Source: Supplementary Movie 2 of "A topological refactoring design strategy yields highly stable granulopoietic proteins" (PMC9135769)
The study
The authors redesign human granulocyte-colony stimulating factor (G-CSF) into smaller proteins, named Boskar, and test their stability, receptor binding and activity in cell cultures, zebrafish and mice.

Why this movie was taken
It belongs to a set of four comparing NFS-60 cells, a mouse blood-forming cell line used to assay G-CSF activity, under PBS only, rhG-CSF, Boskar3 or Boskar4. Here the cells receive recombinant human G-CSF (rhG-CSF, 10 ng/mL), the reference treatment. The images are grey, label-free transmitted light, with no fluorescent marker, from an IncuCyte live-cell imager with a 10x objective. Three fields lie side by side, each with its own clock and scale bar; the paper does not say what they are (possibly replicate wells). The printed clock runs from 0 to 9 d 20 h (236 h) over 61 frames, about 4 h apart on average, whereas the caption says 136 h. The scale bar value is not legible here.

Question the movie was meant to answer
How does the number of cells in the field change over time with rhG-CSF?

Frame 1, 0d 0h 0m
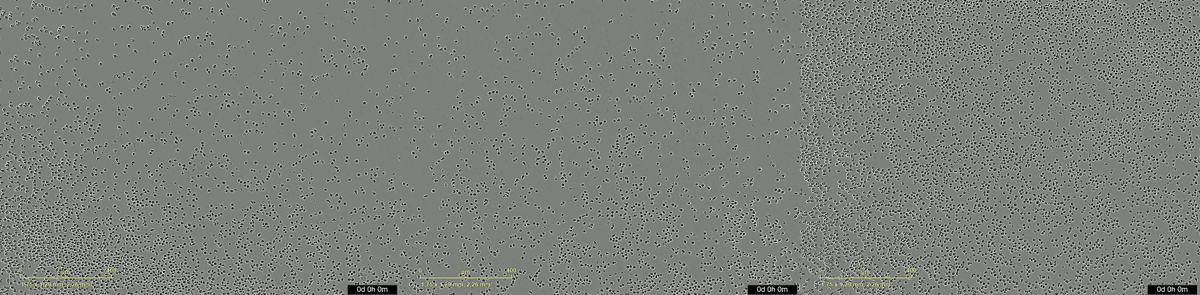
NFS-60 cells are mouse myeloid leukaemia cells that grow in suspension and, as known from other work, depend on a cytokine such as IL-3 or G-CSF to survive and divide. G-CSF brings two receptor chains together at the cell surface, so the JAK kinases bound to them activate each other and signal through STAT3/STAT5, MAPK and PI3K-Akt. These pathways restrain apoptosis and push cells through the cycle; without cytokine, the cells normally stop dividing and die. Here rhG-CSF supplies that signal, so the cell number over the coming days reports the balance of division and death, the reference for the Boskar proteins.

At the start the cells have settled as small, round bodies, refractile at their rims, with no spreading, as expected of non-adherent blood cells. In much of the first two fields they stand alone or touch in pairs and short chains, which could be recent divisions or chance contacts. A few fainter, irregular bodies are probably dying cells, debris or cells out of focus. The cells are unevenly distributed: the third field holds roughly 2.5 to 3.5 times as many as either of the others, most of them crowded against neighbours, while the first two have open space and denser patches, probably from settling. Because loose cells can drift, a local rise in density alone would not prove division.

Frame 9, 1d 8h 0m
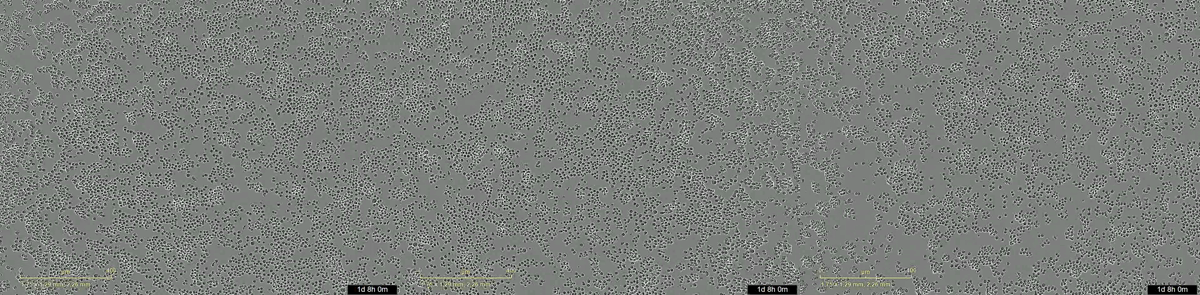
The rhG-CSF-treated population is now expanding, with division outpacing death, as expected if receptor signalling keeps the cells alive and cycling. The first change was not growth: within 4 h the first two fields filled and the crowded third thinned, while the summed count of the three fields rose only by about a tenth, so loose cells had probably been shifted and spread more evenly. Numbers then stayed flat until about 16 h, perhaps a lag while the cells re-entered the cycle. Between 20 and 32 h they climbed about 1.6-fold in all three fields, and up to 1.8-fold in the sparsest part of the second. A rise shared by every field is hard to explain by drift alone and fits a doubling time of roughly 18 h, or somewhat less because overlapping cells are missed.

The cells stay round and refractile, with few obvious corpses. Small groups have grown into patches, some overlapping enough to blur individual outlines. Daughters staying beside their mothers would produce this, although weak adhesion or settling together could contribute. Open space remains, so room is probably not yet limiting growth.

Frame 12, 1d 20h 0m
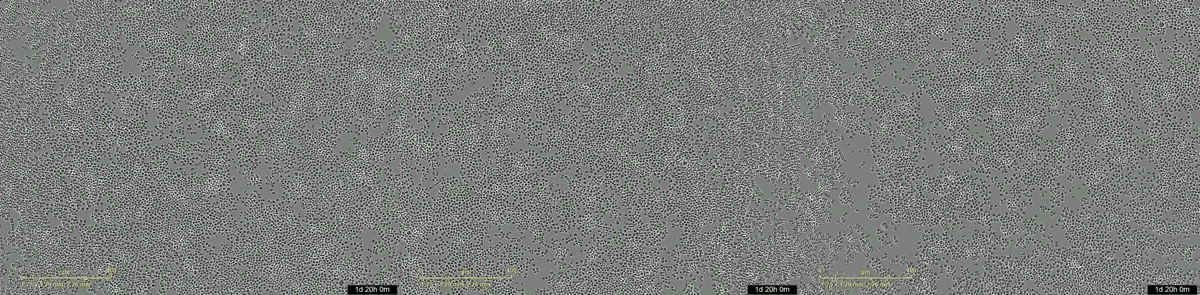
The rhG-CSF-treated cells are still multiplying, with no sign that survival or division is faltering. Density rises at each 4 h step in all three fields, and each field gains about 1.6-fold over these 12 h, the same pace as in the preceding 12 h, consistent with most cells cycling and few dying.

Patches thicken and spread outward until they merge, while the larger bare areas keep their positions and shrink from their edges. This persistence favours local division over the bulk shifting suspected at the start, though individual divisions cannot be resolved and cells may still be settling in or being nudged outward by their neighbours.

The cells remain small and round, now packed side by side, and overlap blurs the densest patches. Suspension blood cells generally lack strict contact inhibition, so crowding alone need not stop them. Covered area will soon underestimate cell number, and nutrients or the G-CSF itself, which cells consume by internalising it with its receptor, will probably become limiting later.

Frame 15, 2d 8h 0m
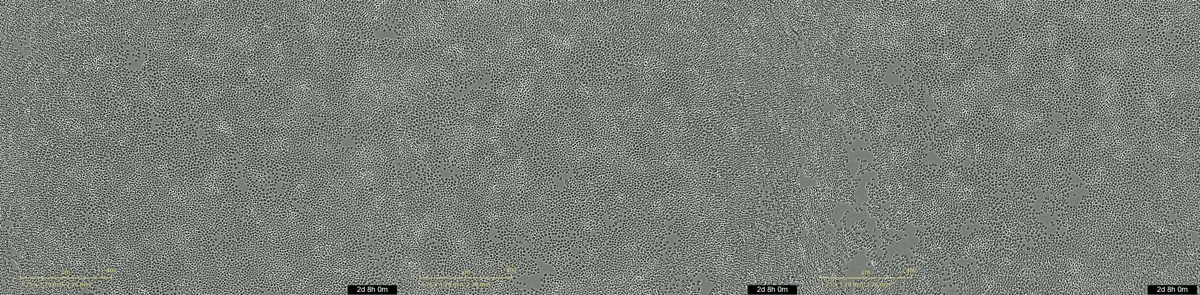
The rhG-CSF-treated population keeps growing and is now close to covering the floor of the well, so receptor signalling and nutrients evidently still support more division than death at 56 h. Gaps in all three fields narrow step by step. Only small pockets remain in the first two, while the large bare strip in the third is broken up by cells but not yet closed. The same gaps can be followed throughout, which again favours local multiplication, with daughters nudging neighbours into free space, over bulk drift.

Where separate round bodies stood at 44 h, many areas now show a tight, maze-like texture, and the blurred patches have broadened. The cells are probably being pressed together and beginning to ride over one another, because weakly attached cells can pile up instead of stopping at confluence. From here covered area hardly reports growth: a plateau could mean a full floor, not arrested cells. No wave of shrunken or fragmented cells suggests that the cytokine has run out, although sparse deaths would be hidden in this crowd.

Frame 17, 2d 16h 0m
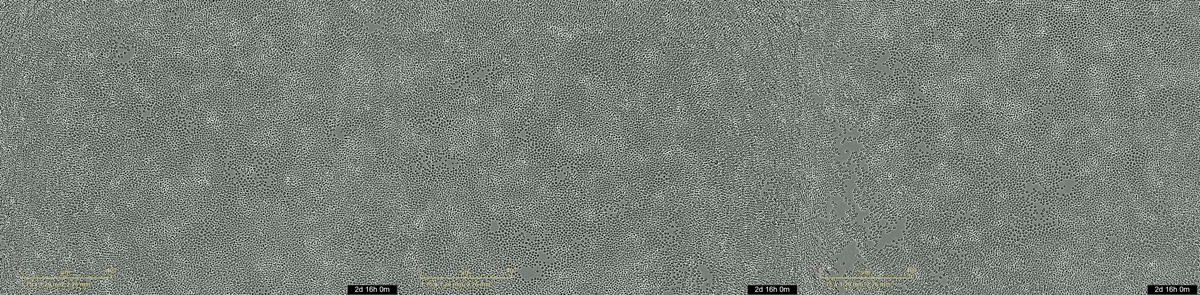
The rhG-CSF-treated population is still gaining ground, now mostly by packing tighter and filling the last gaps. Over these 8 h the remaining pockets in the first two fields shrink or become dotted with cells, and the bare strip in the third narrows without closing. The pockets keep their arrangement while shifting slightly together in all fields, which looks like plate repositioning rather than cell migration.

About two-thirds of the bare floor left in the third field at 56 h has been covered, and more in the other two. In proportion to what remains, the third field's gaps are closing about as fast as in the preceding 12 h, so there is no sign here that growth is slowing. Some daughters are probably also being squeezed upward into a second layer instead of sideways into free floor; the spreading maze-like texture supports tighter packing and possibly layering, but it cannot separate the two. Cells bordering the gaps still look round and intact, with no obvious wave of death, so survival signalling probably remains sufficient.

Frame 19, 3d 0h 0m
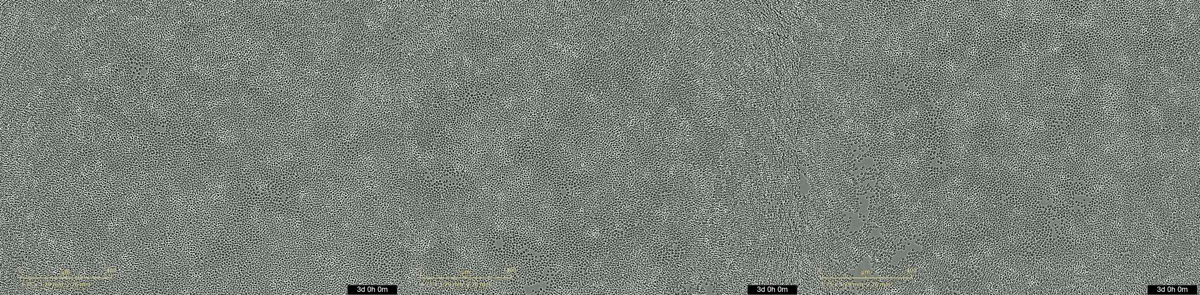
The rhG-CSF-treated cells have now covered almost the whole well floor, and net growth still seems positive at 72 h. Over these 8 h, the pockets left in the first field fill in and the second field keeps only remnants. In the third, the bare strip breaks into smaller islands: one curved gap shrinks, then splits as round cells come to occupy its middle. Both 4 h steps go the same way, and the gaps remain recognisable despite a small common shift of the view, so local filling explains this better than bulk redistribution.

The last gaps persist beside dense, blurred patches, so crowded cells are not quickly spreading into free floor. NFS-60 cells probably move little and are displaced mainly by dividing neighbours, with surplus daughters perhaps stacking upward. Slower division as medium and cytokine are consumed remains possible. Cells at the gap edges stay round and intact, with no visible wave of death, so survival signalling probably still holds.

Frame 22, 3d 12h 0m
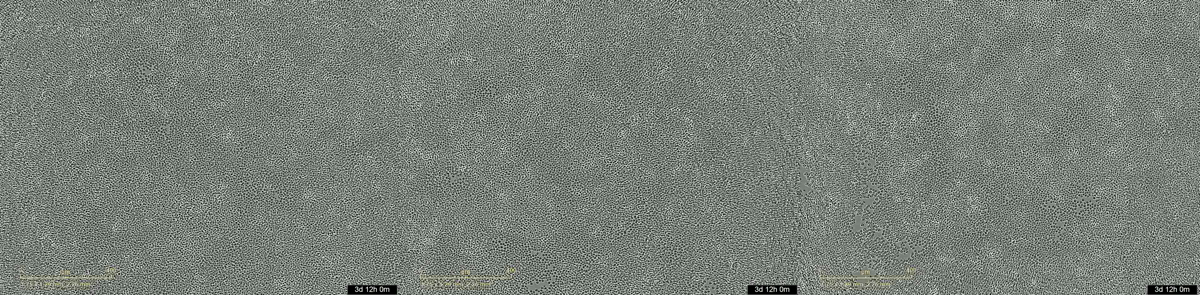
The rhG-CSF-treated population is finishing its cover of the well floor, so cells are still being added to the layer at 84 h, with no visible net loss. In the second field the last pockets fill in. In the third, the chain of bare islands loses about three-quarters of its area over the 12 h: round cells dot the islands and narrow them, and the largest is reduced to a narrow remnant. An island at the edge of this field seems to vanish after the first 4 h only because the view shifts; it is back later and has shrunk little.

Former gaps remain recognisable as looser patches of separate round cells amid the maze-like crowd. That persistence fits daughters and pushed neighbours entering locally, with little mixing by migration.

The blurred patches do not clearly enlarge, so these frames give no firm evidence of faster stacking. Division may be slowing as nutrients and G-CSF are consumed, or surplus cells may be layering unseen; with the floor nearly full, covered area cannot tell which. The cells around the gaps stay round and intact, suggesting that survival signalling is still adequate.

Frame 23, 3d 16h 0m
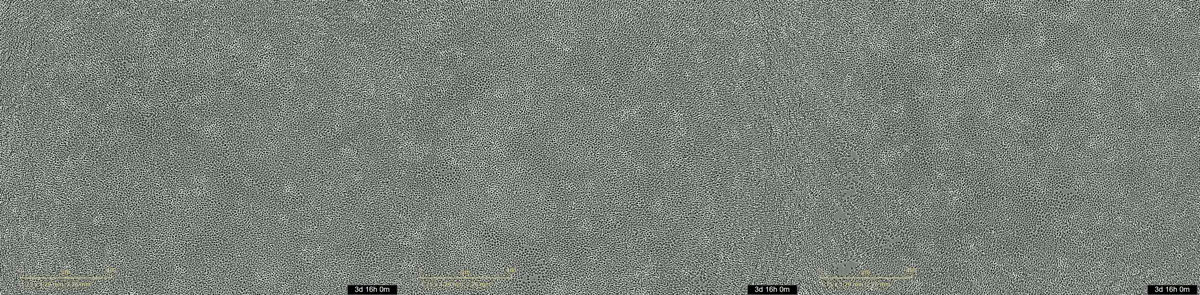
Over these 4 h, the rhG-CSF-treated population holds a nearly full layer and gains a little more floor. In the third field, the same chain of small bare islands persists after a common shift of the view. The smallest islands become dotted with cells and close, and the largest goes from elongated to more compact; together the islands lose about a fifth of their area. This is a smaller step than before, but the islands are now only a few cells wide, so one step is too uncertain to show that filling has slowed.

The cells beside them look less separate and more maze-like, probably because neighbours are settling and pressing together; slight focus differences could add to this. Such rearrangement can reshape a gap without any birth or death. Division may be slowing as nutrients and G-CSF are used up, or daughters may be stacking over their neighbours, but one 4 h step is shorter than a cell cycle and cannot decide. No holes open and no wave of shrunken cells appears, so nothing points to failing survival signalling, although deaths inside the packed layer would be hard to see.

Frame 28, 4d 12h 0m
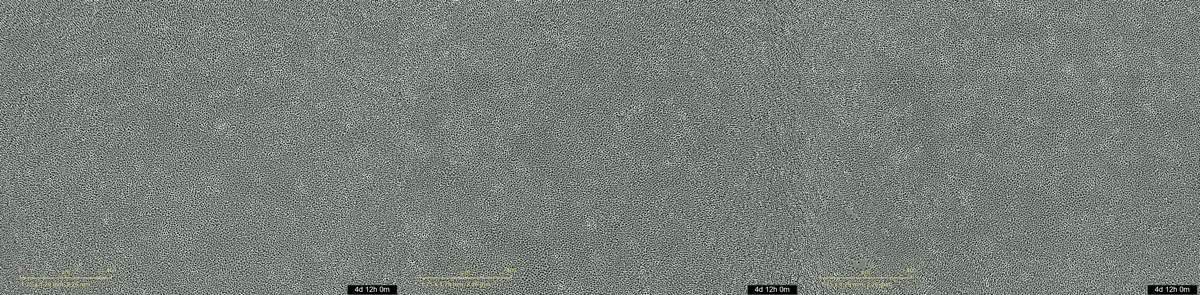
The rhG-CSF-treated population closes almost all the floor still bare at 88 h, so births and pushed-in neighbours more than match any loss at the gaps. In the third field the chain of bare islands fills one by one over these 20 h, and by 108 h only a sliver of the largest remains. The cells have therefore kept entering free floor, although neighbours merely settling and pressing together could help to erase such small gaps.

The pale patches are a different structure. They lie where cells had earlier clustered and overlapped, so they are probably piled clumps and not looser spots. Over these 20 h many soften, as clumps flattening, the crowd around them thickening to match, or a focus change would produce.

The fine pattern of the packed cells differs from one time point to the next, which fits loosely attached cells jostling, plus small focus changes, and is not evidence of growth. With the floor full, further division would have to go into stacking, which this view cannot count. No holes open, but in the PBS movie of this set starved cells shrink and stay on the floor, so a full floor says little about survival.

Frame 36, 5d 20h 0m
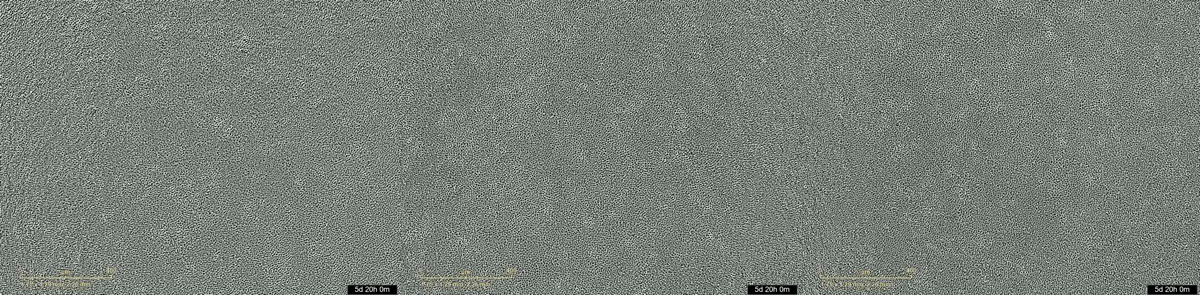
The rhG-CSF-treated cells close their last bare sliver, in the third field, within about the first 12 h, and the culture then stays saturated through 140 h with no visible net gain or loss. These 32 h would span more than one doubling at the early pace, yet the crowd neither opens nor obviously thickens. Division has therefore probably slowed as nutrients and G-CSF run down and waste builds up, or births are being offset by deaths or hidden by stacking; this view cannot separate these.

Several small pale patches, probably piled clumps, keep their places in all three fields, while others soften slightly. The fine pattern also carries over from one time point to the next more faithfully than it did before 108 h. The cells are thus probably jammed, jostling locally without mixing across the layer. The coarser, slanted texture at the outer edge of the first field is not firm evidence of a new cell state, because similar texture comes and goes near the field edges, probably with focus or lighting.

No holes or spreading areas of shrunken cells appear. Scattered deaths would be hidden, and in the PBS movie dying cells shrink but stay where they lie, so a full layer does not prove viability.

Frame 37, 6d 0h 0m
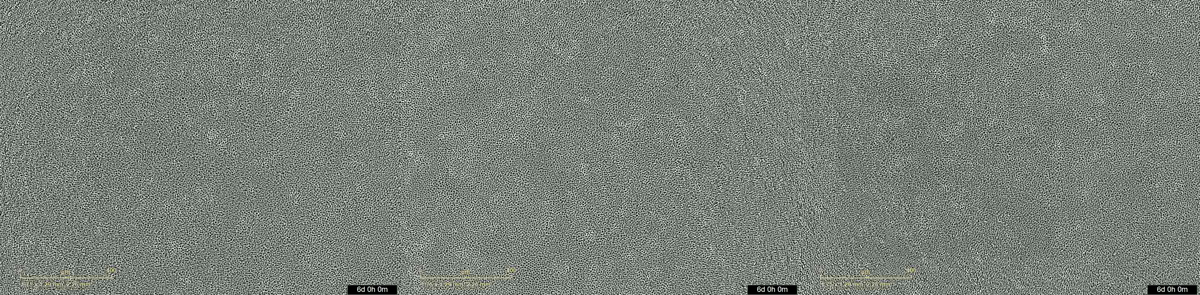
The rhG-CSF-treated layer stays saturated at 144 h, with no visible net gain or loss of cells over these 4 h. The cells remain tightly packed in all three fields, and several small pale patches can still be recognised after slight shifts, as expected of a jammed crowd that jostles locally but mixes little.

The coarse, slanted texture at the outer edge of the first field has softened into the ordinary maze-like pattern, while a similar texture is now stronger where the second and third fields meet. A change in cell state would be unlikely to reverse and reappear elsewhere so quickly, so this supports the earlier reading of focus or lighting.

No holes open and no areas of shrunken cells spread, so the layer is not visibly collapsing, but whether its cells still receive enough survival signal cannot be read from cover alone. The interval is shorter than a cell cycle, and a full floor cannot distinguish slowed division from births balanced by deaths or hidden by stacking.

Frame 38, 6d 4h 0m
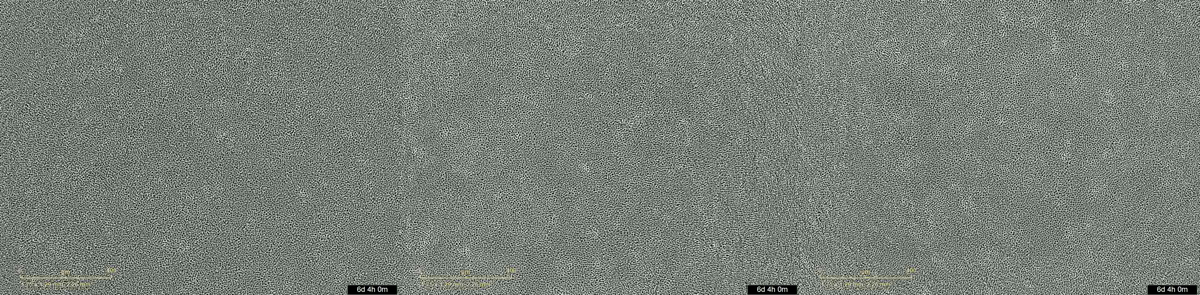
The rhG-CSF-treated layer did not visibly gain or lose cells between 144 and 148 h. All three fields stay closely packed, and several small pale patches remain recognisable in roughly the same places, so the cells are still jammed together and mixing little. In the third field the fine maze-like pattern is rearranged but no coarser or sparser, which fits loosely attached cells jostling, with slight focus changes contributing.

No bare floor opens and no cluster of shrunken cells appears, so the cells have not detached as a population. Nutrients and G-CSF are presumably well drawn down by now, and cells that lost their survival signal could still lie in place, so the layer does not show whether signalling continues. The step is shorter than a cell cycle, and a full floor hides stacking and scattered deaths, so the balance of division and death remains unresolved.

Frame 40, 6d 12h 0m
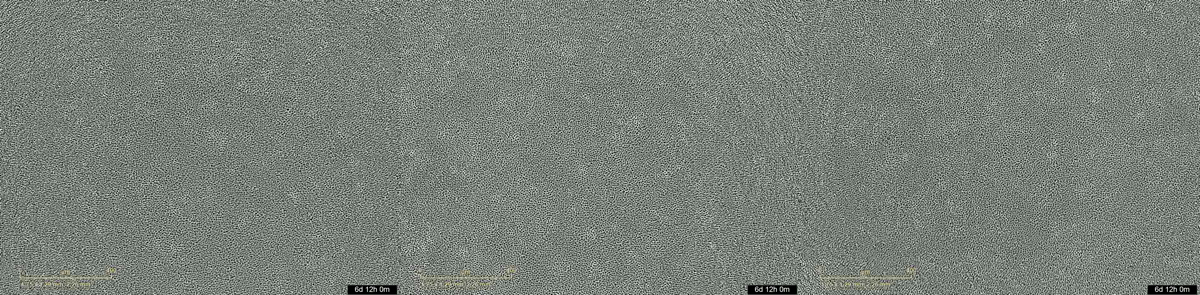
The rhG-CSF-treated layer shows no net gain or loss of cells between 148 and 156 h, so the culture remains saturated. The cells fill the floor in all three fields, and many of the small pale patches stay recognisable across both 4 h steps, while a few in the third field soften. Neighbours probably resettle locally within a jammed crowd. The fine maze-like pattern rearranges at each step but grows neither coarser nor sparser.

The slanted texture where the second and third fields meet has now lasted about 12 h, and a similar one shows along the upper parts of the first two fields. It stays near field margins, so focus or lighting still explains it better than a change in the cells, although local piling cannot be excluded.

No bare floor opens, which argues against mass detachment or lysis. Dying cells held in place by their neighbours could still go unseen, so continued survival signalling is only an inference.

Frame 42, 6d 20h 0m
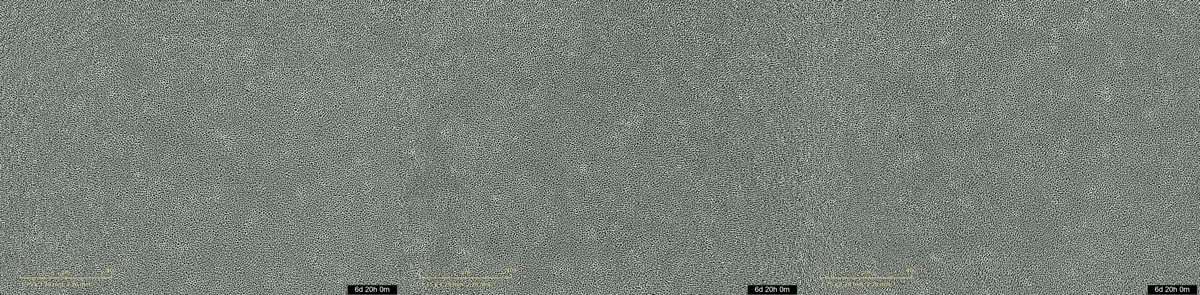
The rhG-CSF-treated layer stays saturated from 156 to 164 h, with no visible net gain or loss of cells. The cells still cover the floor in all three fields, and several small pale patches can be recognised at both 4 h steps, so the crowd remains jammed and mixes little. Between them the fine maze-like pattern rearranges without becoming coarser or sparser, as loosely attached cells jostling in place would produce, with slight focus changes adding to it.

The slanted texture in the outer part of the second field weakens within the first 4 h, though some remains where that field meets the third. Such quick fading makes the local piling left open earlier less likely and favours focus or lighting.

No bare floor opens, so there is no mass detachment or lysis. Division has probably slowed as nutrients and G-CSF run down, but stacking or deaths balanced by births would look the same here.

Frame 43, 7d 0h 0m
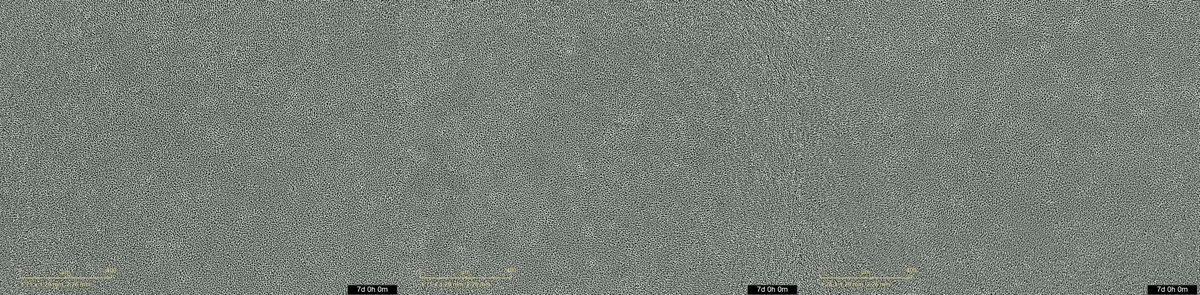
The rhG-CSF-treated layer remains saturated at 168 h, with no visible net gain or loss of cells over these 4 h. The cells still cover the floor in all three fields. Many of the small pale patches in the first field have faded, while a few in the second and third remain. These patches are probably clumps of piled cells, so they could have flattened, but many fading together within 4 h could equally reflect a slight focus change, and neither is evidence of new growth. In the first field the maze-like pattern looks a little more connected, within the range it has shown before.

The slanted texture where the second and third fields meet has strengthened and widened after weakening by 164 h, and such coming and going again favours focus or lighting over lasting piling.

No bare floor opens, so the population is not detaching or lysing en masse. Seven days after a single known dose level, G-CSF and nutrients are probably depleted, but the full floor hides how many cells still divide or live.

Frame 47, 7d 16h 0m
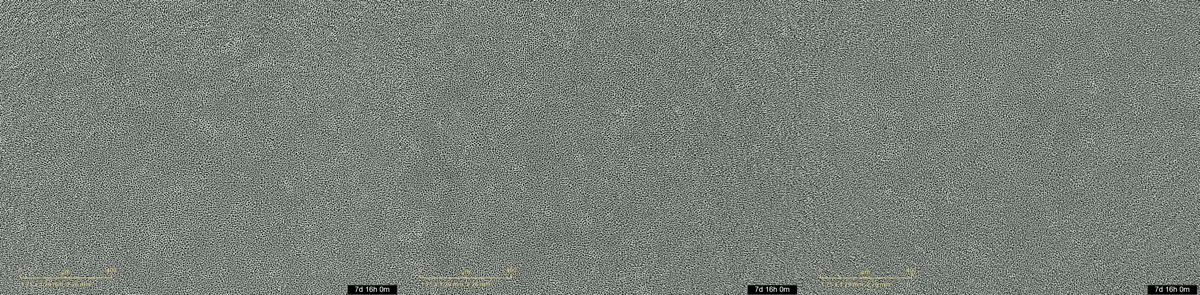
The rhG-CSF-treated layer stays saturated from 168 to 184 h, with no visible net gain or loss of cells. The cells cover the floor in all three fields at every 4 h step, and a few pale patches, such as the cluster near the middle of the second field, keep their places throughout, so the crowd is still jammed and mixing little. Pale patches are again evident in the first field, several of them in their old places, so their fading at 168 h was probably a focus effect and not clumps of piled cells flattening.

The slanted texture where the second and third fields meet weakens by 176 h, partly returns at 180 h and fades again, without a lasting change in the cells.

Sixteen hours is about one cell cycle at the early pace, yet the layer neither coarsens nor opens. Division has probably slowed or stopped as nutrients and G-CSF run down, but stacking, or deaths balanced by births, would look the same. No mass detachment or lysis is visible.

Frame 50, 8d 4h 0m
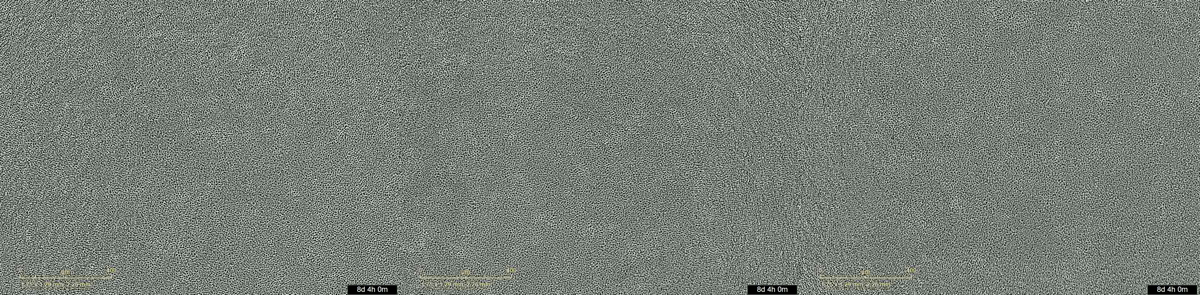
The rhG-CSF-treated layer stays saturated from 184 to 196 h, with no visible net gain or loss of cells. The cells still cover the floor in all three fields at each 4 h step, and the fine maze-like pattern rearranges without becoming steadily coarser or sparser, as expected of loosely attached cells jostling in a full layer.

The pale cluster near the middle of the second field, which had kept its place until 184 h, fades step by step to about half its contrast and is now hard to make out. The piled cells there may have flattened into the layer, but similar patches have faded and returned before, so focus could also explain it. The slanted texture where the second and third fields meet strengthens, weakens by 192 h and strengthens again, which still favours focus or lighting over lasting piling.

No bare floor opens, so mass detachment or lysis has not begun. Nutrients and G-CSF are probably depleted, but slowed division, hidden stacking and deaths balanced by births remain indistinguishable.

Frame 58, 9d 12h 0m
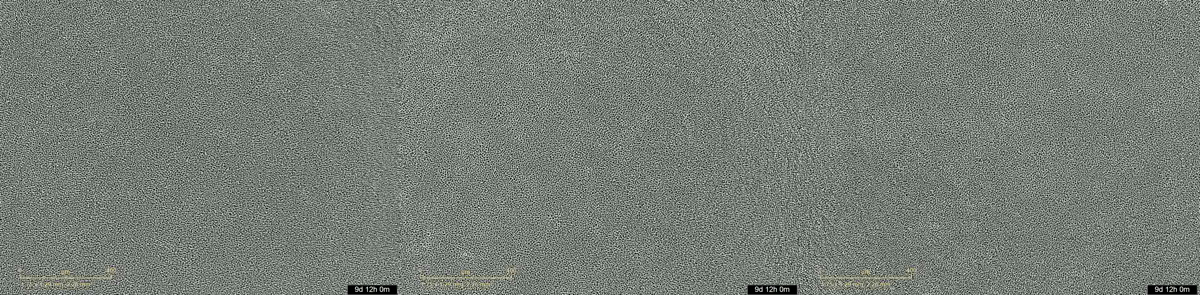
The rhG-CSF-treated layer stays saturated from 196 to 228 h, with no visible net gain or loss of cells. A small pale patch in the upper part of the first field stays recognisable until about 224 h, so the crowd is still jammed and mixing little. It is hard to find 4 h later, when the slanted texture also shifts from the outer part of the first field toward its border with the second. Such an abrupt joint change fits focus or lighting better than cells settling or piling.

These 32 h would have allowed one or two cell cycles at the early pace, yet the maze-like pattern grows neither steadily coarser nor sparser. Net expansion has probably ended as nutrients and G-CSF run out, but slow stacking or births balanced by deaths remain possible. No bare floor opens, which argues against mass detachment or lysis, although dead cells held in place could go unseen. Cell number is therefore readable only from the early rise, before the floor filled.

